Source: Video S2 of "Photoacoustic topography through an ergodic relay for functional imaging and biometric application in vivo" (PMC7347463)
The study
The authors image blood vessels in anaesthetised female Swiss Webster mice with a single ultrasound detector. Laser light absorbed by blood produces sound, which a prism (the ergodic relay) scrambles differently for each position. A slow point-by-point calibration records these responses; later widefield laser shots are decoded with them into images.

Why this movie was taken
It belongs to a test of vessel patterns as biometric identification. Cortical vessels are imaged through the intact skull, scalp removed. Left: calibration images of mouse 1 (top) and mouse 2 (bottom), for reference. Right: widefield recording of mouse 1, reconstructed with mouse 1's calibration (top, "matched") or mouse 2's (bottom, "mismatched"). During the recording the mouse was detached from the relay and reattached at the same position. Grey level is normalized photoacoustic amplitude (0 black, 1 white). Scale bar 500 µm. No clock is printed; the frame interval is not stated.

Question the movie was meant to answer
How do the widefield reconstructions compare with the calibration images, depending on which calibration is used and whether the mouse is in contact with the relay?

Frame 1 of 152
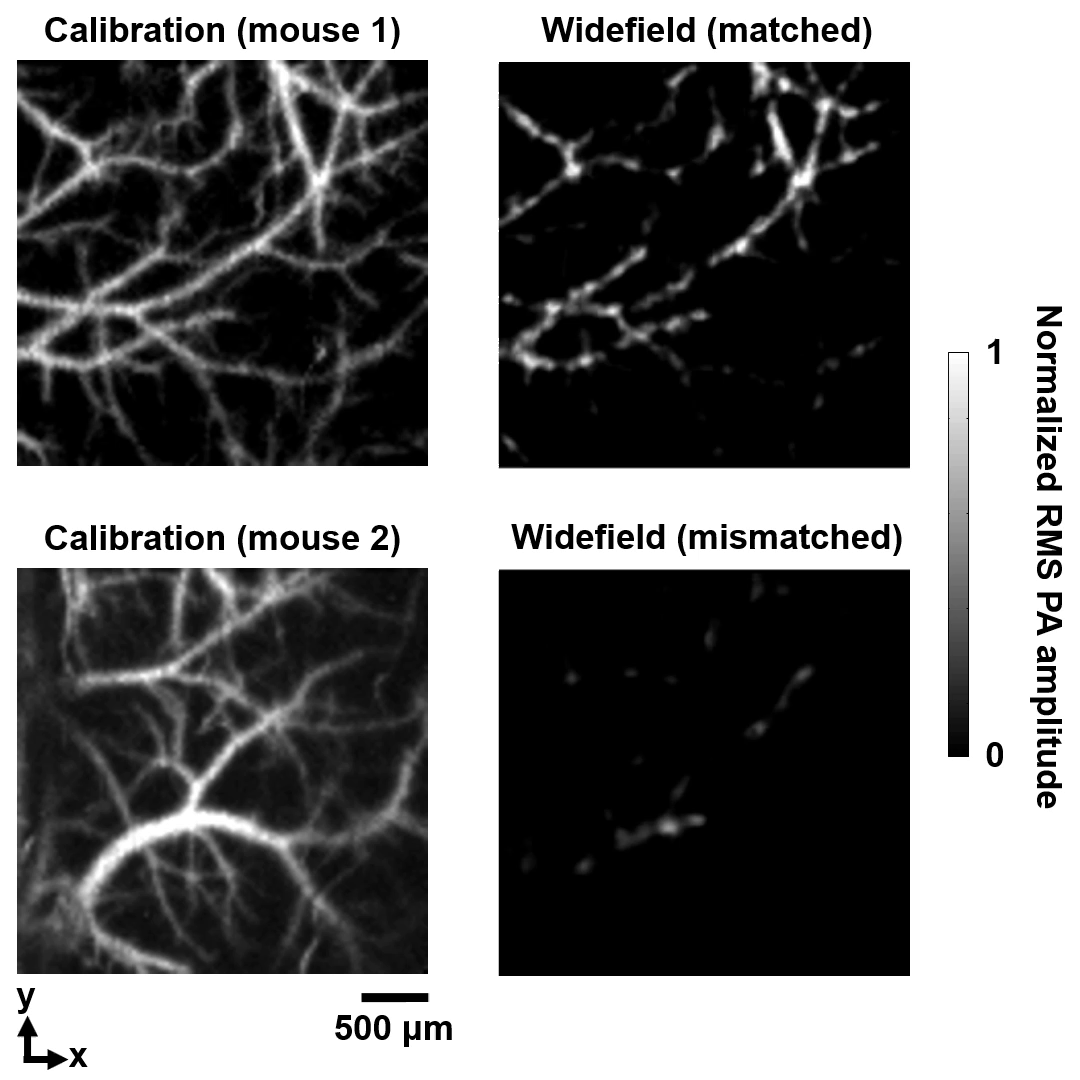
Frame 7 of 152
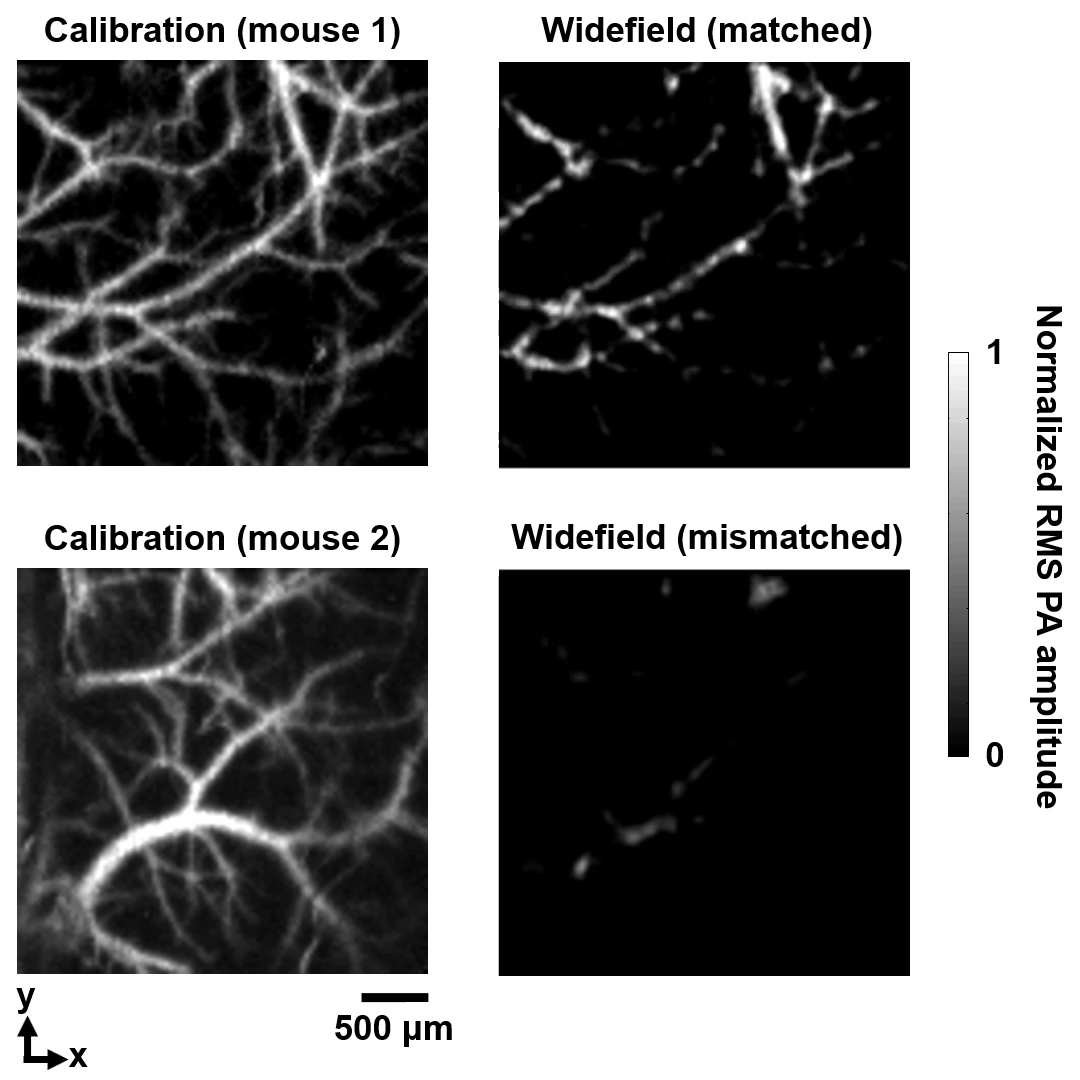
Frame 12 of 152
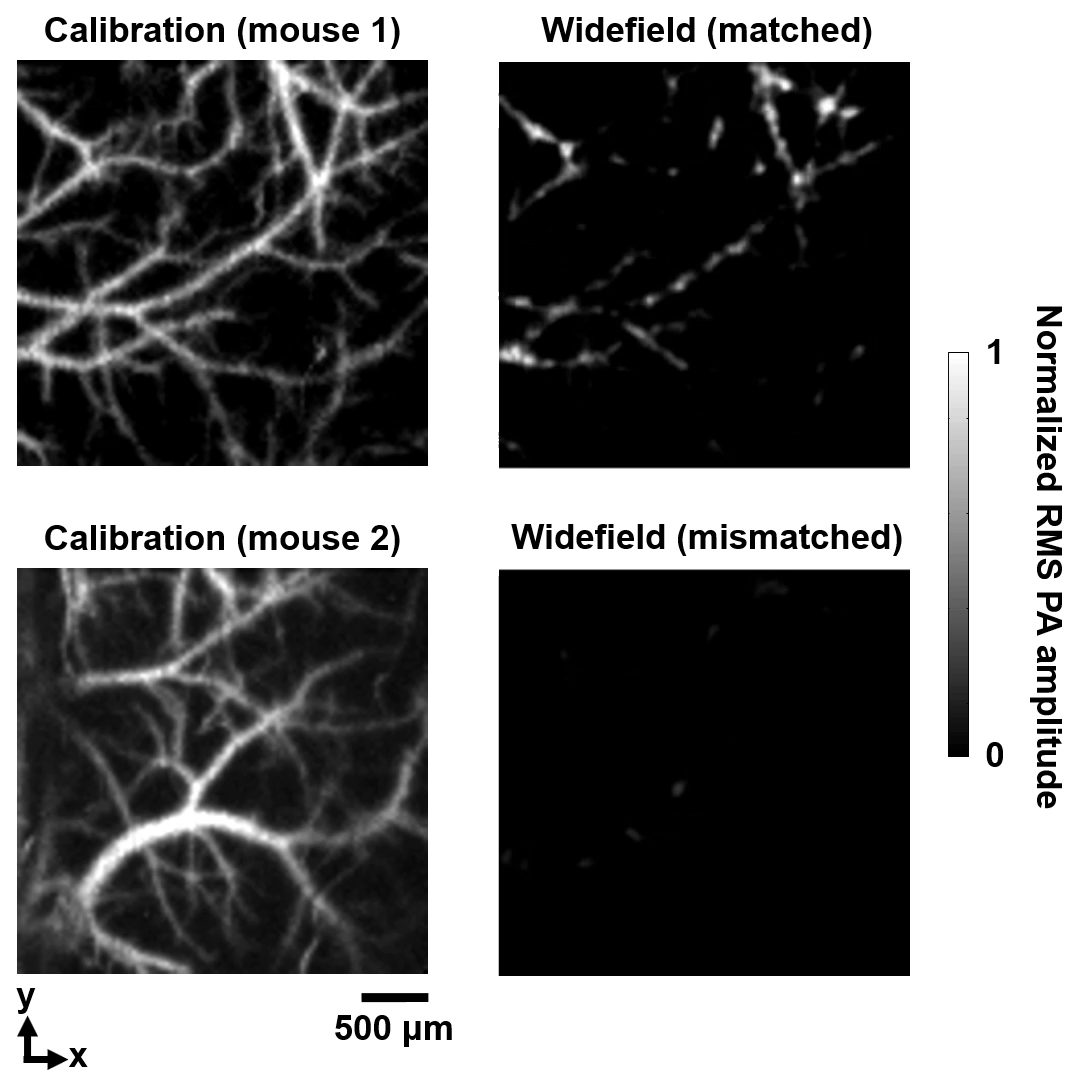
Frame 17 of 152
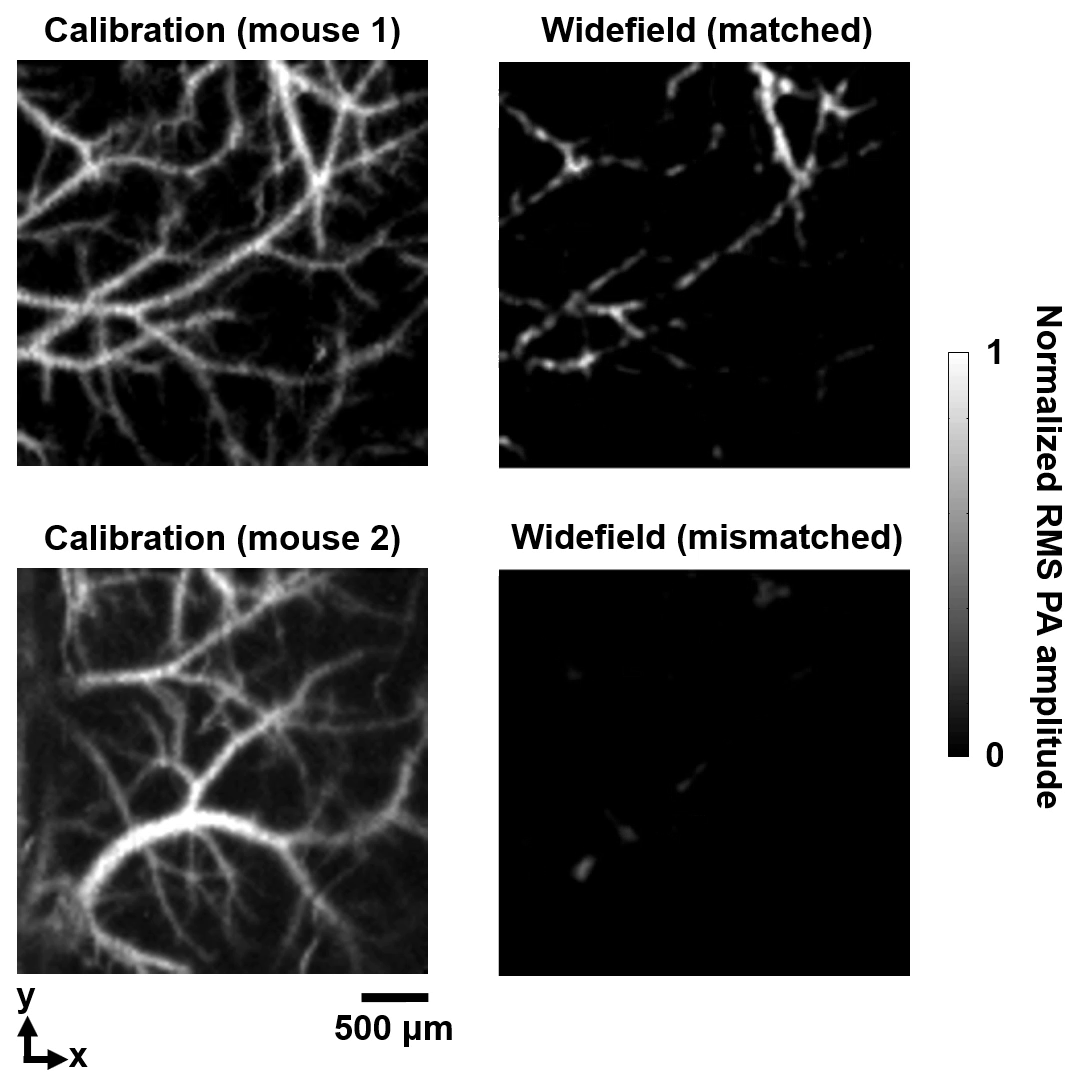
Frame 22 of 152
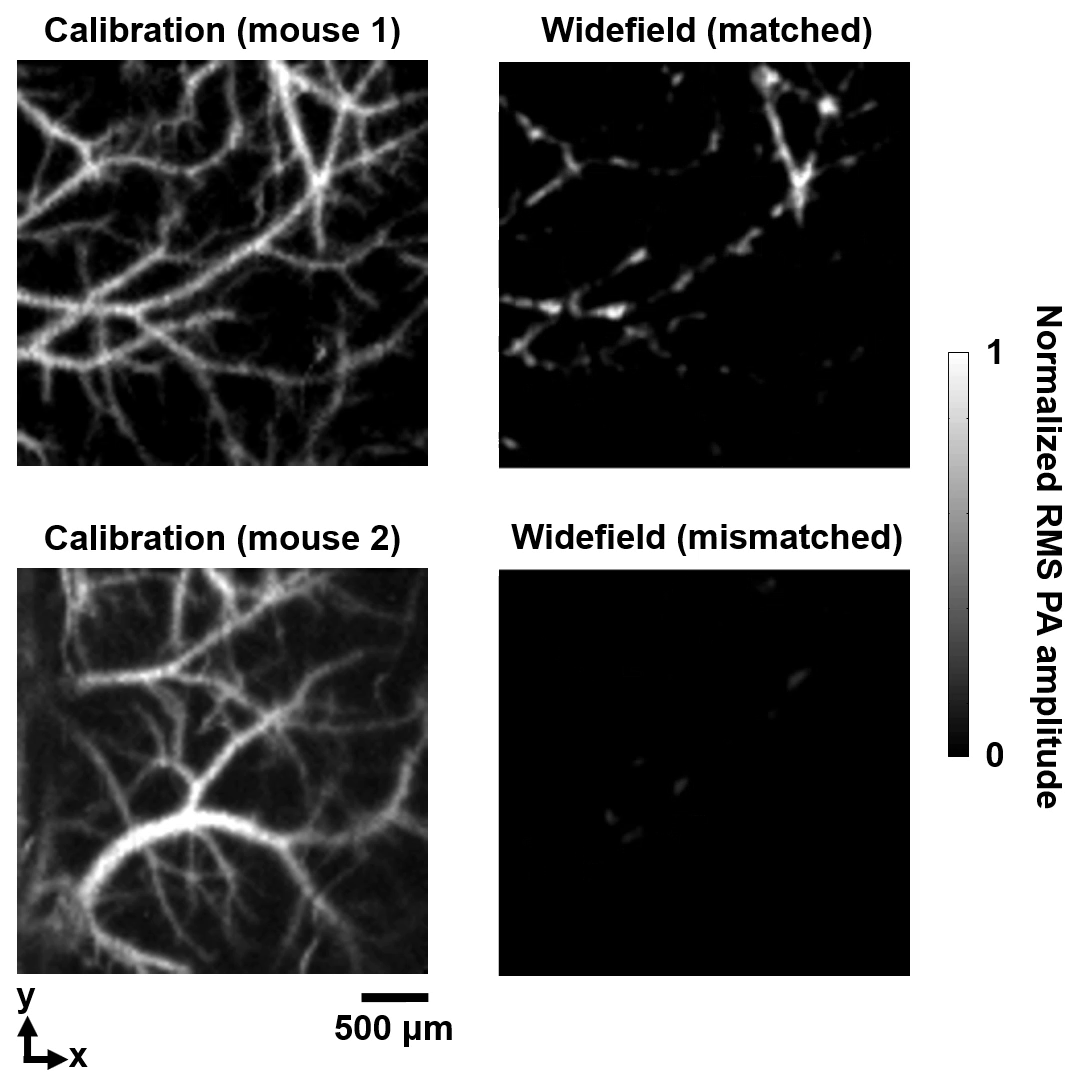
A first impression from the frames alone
The wrong animal's calibration leaks at repeatable sites before and after reattachment. Seen: fragments at frames 1-22 and 82-121 reuse much of the same set of sites, including the upper-edge patch and the arch region, even though the head was detached in between. The notes place most of these where vessels of both mice pass. Random decoding error would not readily return to shared sites. Inference: part of the relay's position code probably survives a change of animal, so a foreign calibration can still locate blood where it holds a strong response. Established knowledge as cited in the notes (PMC10098145) says that in this method an object's tissue alters the response; these fragments suggest the alteration is incomplete.

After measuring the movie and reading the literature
Wrong mouse's calibration still finds real vessels
When one mouse's brain recording is decoded with another mouse's calibration, the faint spots that appear are not random: in this one pair of mice they fall almost only where vessels of both animals overlap or pass within about 0.1 mm of each other, and most return there after the head is lifted off and put back.

The cause could not be tested: that needs raw responses, the reverse decoding (mouse 2 with mouse 1's calibration) or noise input, none of which a movie contains. What follows separates what is seen from what is inferred, in one pair of mice and one direction.

The movie asks whether a mouse's brain vessels are recognised when decoded with its own or another mouse's calibration. The paper says the wrong calibration could not reveal the vessels [8]. As a picture of the whole network that holds. But the faint fragments that remain are not random.

Seen. Fragments appear in 15 distinct images, 5 before the head is detached and 10 after, the last ones near copies; they are absent while it is off [9, 33]. Nine of 12 sites are present in both periods [33]. Repetition alone proves little, since a fixed decoder fed similar sound repeats its mistakes; there the first reader's argument fails. What decides the matter is mouse 1's anatomy. By the Methods, the mismatched decoder knows mouse 1 only through the recorded sound [7, 8]. Yet fragments follow the product of the two vessel maps better than every shifted control in 13 of 15 images, with two weaker exceptions. In 15 of 15 images at most 0.05% of signal lies more than 105 micrometres from a mouse-1 vessel; in frame 77 one shifted control does as well [33]. Site strength tracks the correctly decoded signal at the same place, before and after [33]. Fragment peaks lie 40-52 micrometres from the nearest correct peak, about half the control distance, though 3 of 67 lie beyond 105 [34].

Against a simple rule that overlaps light up: only 6 of 10 strong overlaps do so in both periods, and 6 of 15 at a looser threshold [34].

Inferred, at about 70%. Part of the relay's position code survives a change of head, so a foreign calibration finds blood near some places where it has a strong stored response. The main rival, about 20%, is contamination in processing: a soft mask or starting image from mouse 1. The fragments are cleaner and better placed than my rough simulation produces, which counts against my reading [15, 25]. In favour, fragments are displaced from the matched vessels, and no pixelwise function of the other panels reproduces them well [31, 34].

The source paper prints such an image in Fig. 4b and plots a small residual in Fig. 4c without discussing its location [6, 16]; I could not reproduce those bars. The nearest paper opened, PMC10098145, reports that this method fails on new objects and adds a waveguide to cure it [13, 27]. What is left as new is that the failure is structured. The original method paper could not be opened [26].

The value is methodological: calibration transfer and what a 'non-match' contains. It is not new vascular biology.

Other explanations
1. Random decoding error on mouse 2's support (about 0.01). For: a fixed decoder with nearly the same input repeats its errors, so repeatability alone is not evidence, contrary to the first reader. Against: such errors would ignore mouse 1's map; rejected by shift, rotation and far-signal tests [10, 25, 33].
2. Processing contamination: a soft mask, starting image or other mouse-1 information entering the mismatched decoding (about 0.2). For: misplaced signal is cleaner than in my simulation [25]; M correlates with W*C2 up to 0.80, 0.83 with blur [19]. Against: up to 17% of fragment pixels fall where the matched image is black [19]; a flexible pixelwise function of W, C1 and C2 explains only 17-71% of M [31]; peaks are displaced about 50 um [34]. Not excludable without code.
3. Coupling or sensitivity hot spots common to both heads (about 0.05 alone). For: only 6 of 10 overlaps light in both periods [34]; the upper-edge patch is strong in both maps. Against: responses are normalised per position [7]; strength tracks local matched signal [33].
4. Similar anatomy of the two mice (about 0.01): maps correlate only 0.11 [14].
5. Regularisation or display threshold (modifier, not a rival): M falls faster than W (W 7.7 to 5.1, M 0.17 to 0.009) [4, 9], so weak misplaced signal may be hidden.

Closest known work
Nearest, PMC10098145 (opened [13, 20, 27]): says PATER needs object-specific calibration because of boundary conditions; simulates PATER failing on a new object and mentions the same in experiment (data not shown); adds a waveguide giving an early object-independent window. Same: calibration transfer and its boundary cause. Differs: failure reported for plain PATER, no animals. Left as new: in one mouse pair, the residual of a failed transfer in plain PATER falls at places shared by both vessel maps.
PMC7393099 (opened, passages [29]): training repeated for each experiment, 'global uniform calibration' wished for; no mismatch analysis.
PMC10085577 (opened, passages [24]): review describing PATER; the passages do not treat cross-object decoding.
PMC10661598 (opened, keyword search without match [28]): single-detector 3D encoder.
PMC8223468 (original PATER): could not be opened [26], so a statement there cannot be excluded.
PMC8413336 (not opened, listing only [32]): photoacoustic fingerprint biometrics with an array.

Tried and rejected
Repeatability as sufficient evidence: rejected, a fixed decoder repeats its errors. Hard mask by the matched image: rejected [19, 31]. Estimating the shared-code fraction by simulation: abandoned, poor match [15, 25]. '8 of 10 overlaps lit' [14] was lit in either period; corrected to both periods and several thresholds [34]. First pre-only tracking gave nan [14]; redone with a working normalisation [33]. First peak-offset control used all mouse-2 vessels [31]; replaced by a fairer near-vessel control [34]. Explaining Fig. 4(c)'s 0.07: not achieved [14]. Scale checked: 66 px = 500 um [19].

